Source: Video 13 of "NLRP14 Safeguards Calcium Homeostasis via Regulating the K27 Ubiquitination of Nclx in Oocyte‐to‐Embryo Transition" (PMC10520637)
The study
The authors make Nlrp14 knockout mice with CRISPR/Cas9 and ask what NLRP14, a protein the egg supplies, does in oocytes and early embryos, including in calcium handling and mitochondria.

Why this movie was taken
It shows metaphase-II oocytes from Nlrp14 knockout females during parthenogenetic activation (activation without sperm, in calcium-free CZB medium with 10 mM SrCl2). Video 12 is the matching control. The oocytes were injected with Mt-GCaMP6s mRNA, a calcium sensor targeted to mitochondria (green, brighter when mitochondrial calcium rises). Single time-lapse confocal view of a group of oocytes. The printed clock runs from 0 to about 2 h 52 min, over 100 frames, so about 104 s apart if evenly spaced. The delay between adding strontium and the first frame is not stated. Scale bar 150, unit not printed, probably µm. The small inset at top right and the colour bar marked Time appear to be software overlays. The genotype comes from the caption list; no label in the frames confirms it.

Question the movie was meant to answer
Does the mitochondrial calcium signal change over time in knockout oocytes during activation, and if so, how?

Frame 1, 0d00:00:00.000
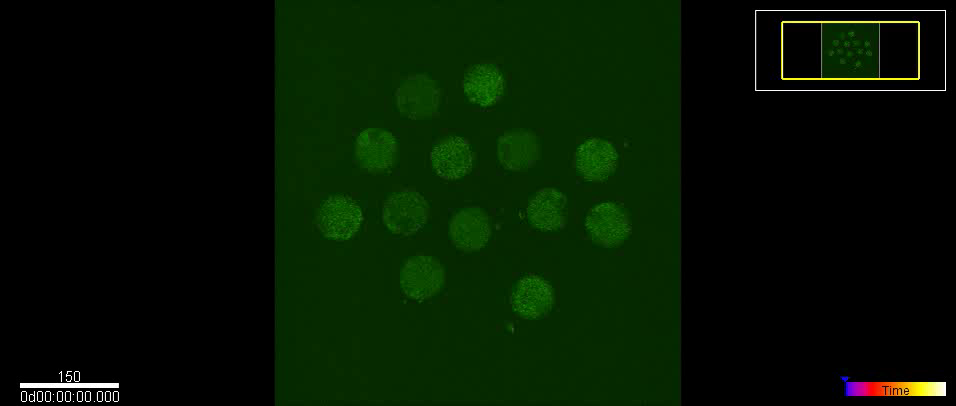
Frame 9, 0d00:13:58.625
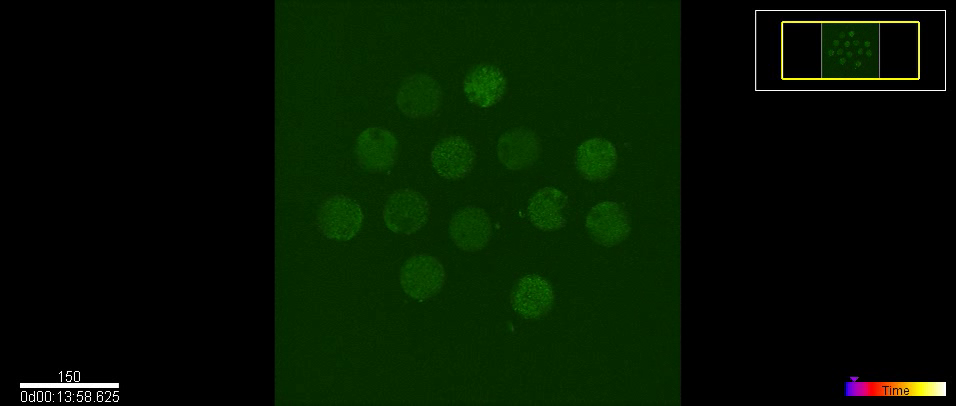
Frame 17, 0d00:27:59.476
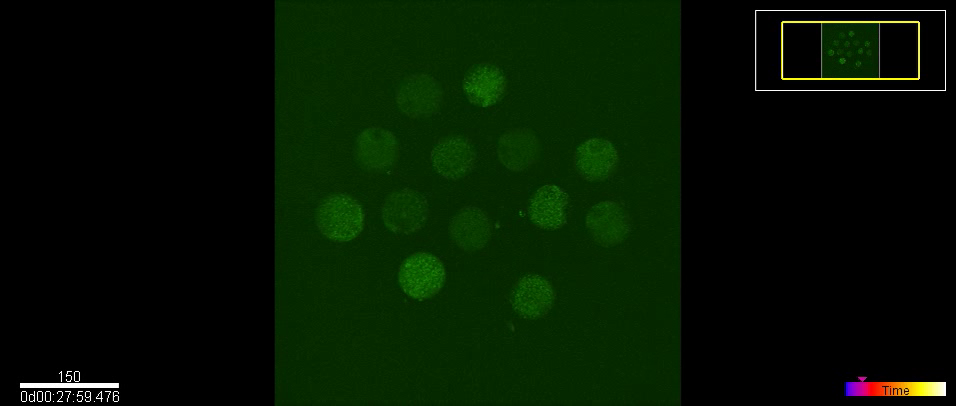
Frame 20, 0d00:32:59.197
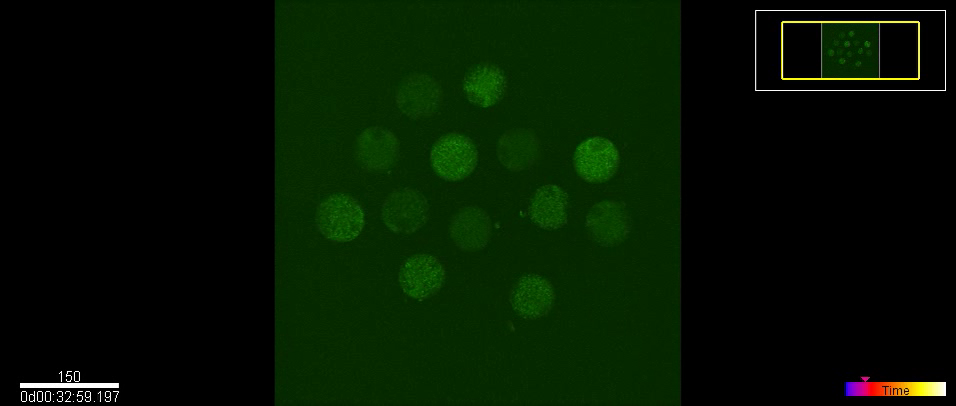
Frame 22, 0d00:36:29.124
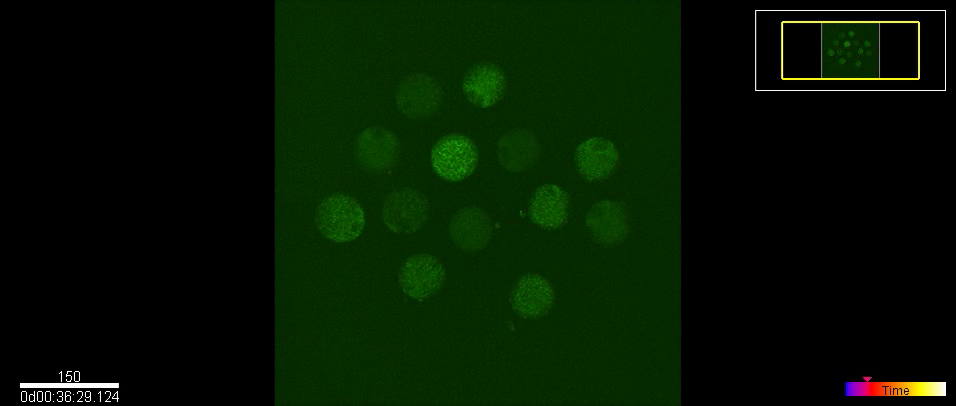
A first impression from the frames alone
A cortical notch develops in an egg with no detected calcium pulse. Seen: the upper-left egg has only a faint mitochondria-poor patch early. From roughly frames 51-60 it becomes a clear notch with brighter shoulders on both sides, giving a heart-shaped outline of signal. This egg is among the six without a clear pulse. The topmost egg, with only one clear load, also sharpens a notch, and similar shapes appear in eggs that pulse repeatedly. Known: calcium normally drives meiotic exit through CaMKII, and the cortex over the meiotic spindle is remodelled at anaphase II. Inference: either cortical remodelling is proceeding with little matrix calcium signal, or this egg had cytosolic pulses that its mitochondria did not report. The second option would separate weak uptake from absent release. Slow rotation of a pre-existing spindle zone into the focal plane could also explain it.

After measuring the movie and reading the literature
Egg's "new notch" was there all along
In one knockout mouse egg with no detected mitochondrial calcium pulse, a dark mitochondria-poor zone, probably around the division spindle, was already present at the start and slowly came to open onto the egg's edge, and this one-plane movie cannot tell spindle movement from the egg turning.

What decides this cannot be measured here: there is one optical plane, no DNA, spindle or membrane label, no unactivated eggs, and no cytosolic sensor in the egg in question.

A mouse egg awaiting activation parks its division spindle under the surface, in cytoplasm that mitochondria largely avoid (established; compare PMC6959240 abstract). In a movie lit by mitochondria that patch should look dark. The first reader saw the upper-left knockout egg gain a notch without a calcium pulse.

The missing pulse holds for this one egg: corrected noise is 1.5%, and injected 20% one-frame pulses are recovered 91 times in 91. The new notch does not. The patch is there from the first frames and does not deepen overall (void/flank 0.54, then 0.43, then 0.51). What changes is the mitochondrial layer over it: rim/flank falls from 0.58 to 0.32, mainly between frames 20 and 50, while the inner edge moves outward about 5 px. The outline does not recede. A closed hole became an open bay.

Rim signal falls in 5 of 7 tracked eggs, with none, one or many pulses; it holds in one-pulse egg 5 and goes the other way in egg 6. Pulse number therefore does not predict it in this small set. Egg 3 turns 49 degrees and egg 9 swings 16, so turning alone can bring a void to the edge. Egg 2 turns at most 7 degrees in plane, its centre shifts about 1 px and its shoulders about 2 px by frame 50, and its texture is renewed no faster than in egg 5, whose void stays closed. That leans slightly toward local movement but cannot exclude tilt. Elsewhere, 2 of 8 knockout eggs in Video 4 show a dark zone reaching the surface, and 1 of 2 knockout eggs in Fig 4D has an elongated spindle at the edge. I rate movement and tilt about even.

The calcium inference is weak. All 8 knockout eggs in Video 4 show a lasting cytosolic rise; Fig S5 plots pulse-free cytosolic rises for eggs with knockout cytoplasm, and Fig 7C the same form in mitochondria, as in egg 2. In the same activation medium, BAPTA/AM suppresses the cortical protrusion over the chromosomes (PMC3179692). Calcium-free remodelling is thus the least likely reading. Whether egg 2 had unreported cytosolic pulses is untestable.

What remains is a familiar structure seen through a mitochondrial sensor, unmentioned in the passages and figures read, and a modest open question about stalled activation.

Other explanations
1. Tilt or focal change of a constant void, about 45-50%. For: eggs 3, 9, 8 turn in plane by 49, 16, 11 degrees; dark patches leave the plane in eggs 7 and 10; shared optical steps. Against: shifts in egg 2 smaller than the void edge's. Decisive test, a z-stack, cannot be run.
2. Cortical remodelling without calcium, under 5%. For: no matrix pulse in 1 egg. Against: slow rise in that egg; cytosolic rise in 8/8 knockout eggs; BAPTA/AM suppresses the strontium-induced cortical protrusion (PMC3179692).
3. Cytosolic pulses not relayed to mitochondria in egg 2, about 10%; compatible with either of the above. For: knockout cytosolic transients exist (Fig 4G). Against: 6 of 13 sibling eggs report loads; S5 shows pulse-free cytosolic rises are possible. Not testable in egg 2.
4. Compression artefact, under 5%. For: blocky frames 1 and 25. Against: multi-frame means give the same trend.
5. Completed second polar body in egg 2, about 5-10%. Against: no septum or separate lobe by frame 100; a septum-like band is seen in control egg 9.

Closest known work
Nearest: PMC3179692 (passages opened). Same: mouse MII eggs, 10 mM SrCl2 in calcium-free CZB, change at the cortex over the spindle (cap protrusion, unilateral furrow, spindle rotation). Differs: zona removed, actin/tubulin/DNA labelled, not Nlrp14 knockout; protrusion blocked by BAPTA/AM; no mitochondria, no per-egg calcium. Left as new: only that a mitochondria-poor zone opens to the edge in 1 tracked knockout egg with a slow matrix rise and no pulse (plus eggs 3 and 9, which turn).
PMC8448345 (passages opened): ethanol; two protrusions and central invagination within about 15 min of anaphase onset. Differs: fast, labelled.
PMC6168559 (passages opened): meiosis I spindle driven into the cortex after anaphase onset.
PMC10167372 (passages opened): second-polar-body transfer; different event.
PMC6959240 (abstract only): meiosis I spindle periphery layer surrounded by mitochondria.
PMC10520637 (source, passages opened): MII-exit failure and sustained calcium; no live void analysis.
No paper found in my searches scored void position against matrix pulses per egg.

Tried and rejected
Hidden pulses: common-mode division and injection, none. Indentation: outer edge does not recede. In-plane rotation as the whole cause in egg 2: at most 7 degrees. Rigid in-plane drift: about 1-2 px, too small alone. Tilt: tried through texture memory, inconclusive because all eggs decorrelate. Pulse number as the driver: rim loss in 5 of 7 tracked eggs with 0 (three), 1 (one) and many (one) pulses, absent in one-pulse egg 5, opposite in egg 6; no simple relation. Control void fate: voids close, open or leave the plane differently among eggs, no consistent sequence. Videos 1-2 show bright aggregates, not scorable. A check failed on an import.

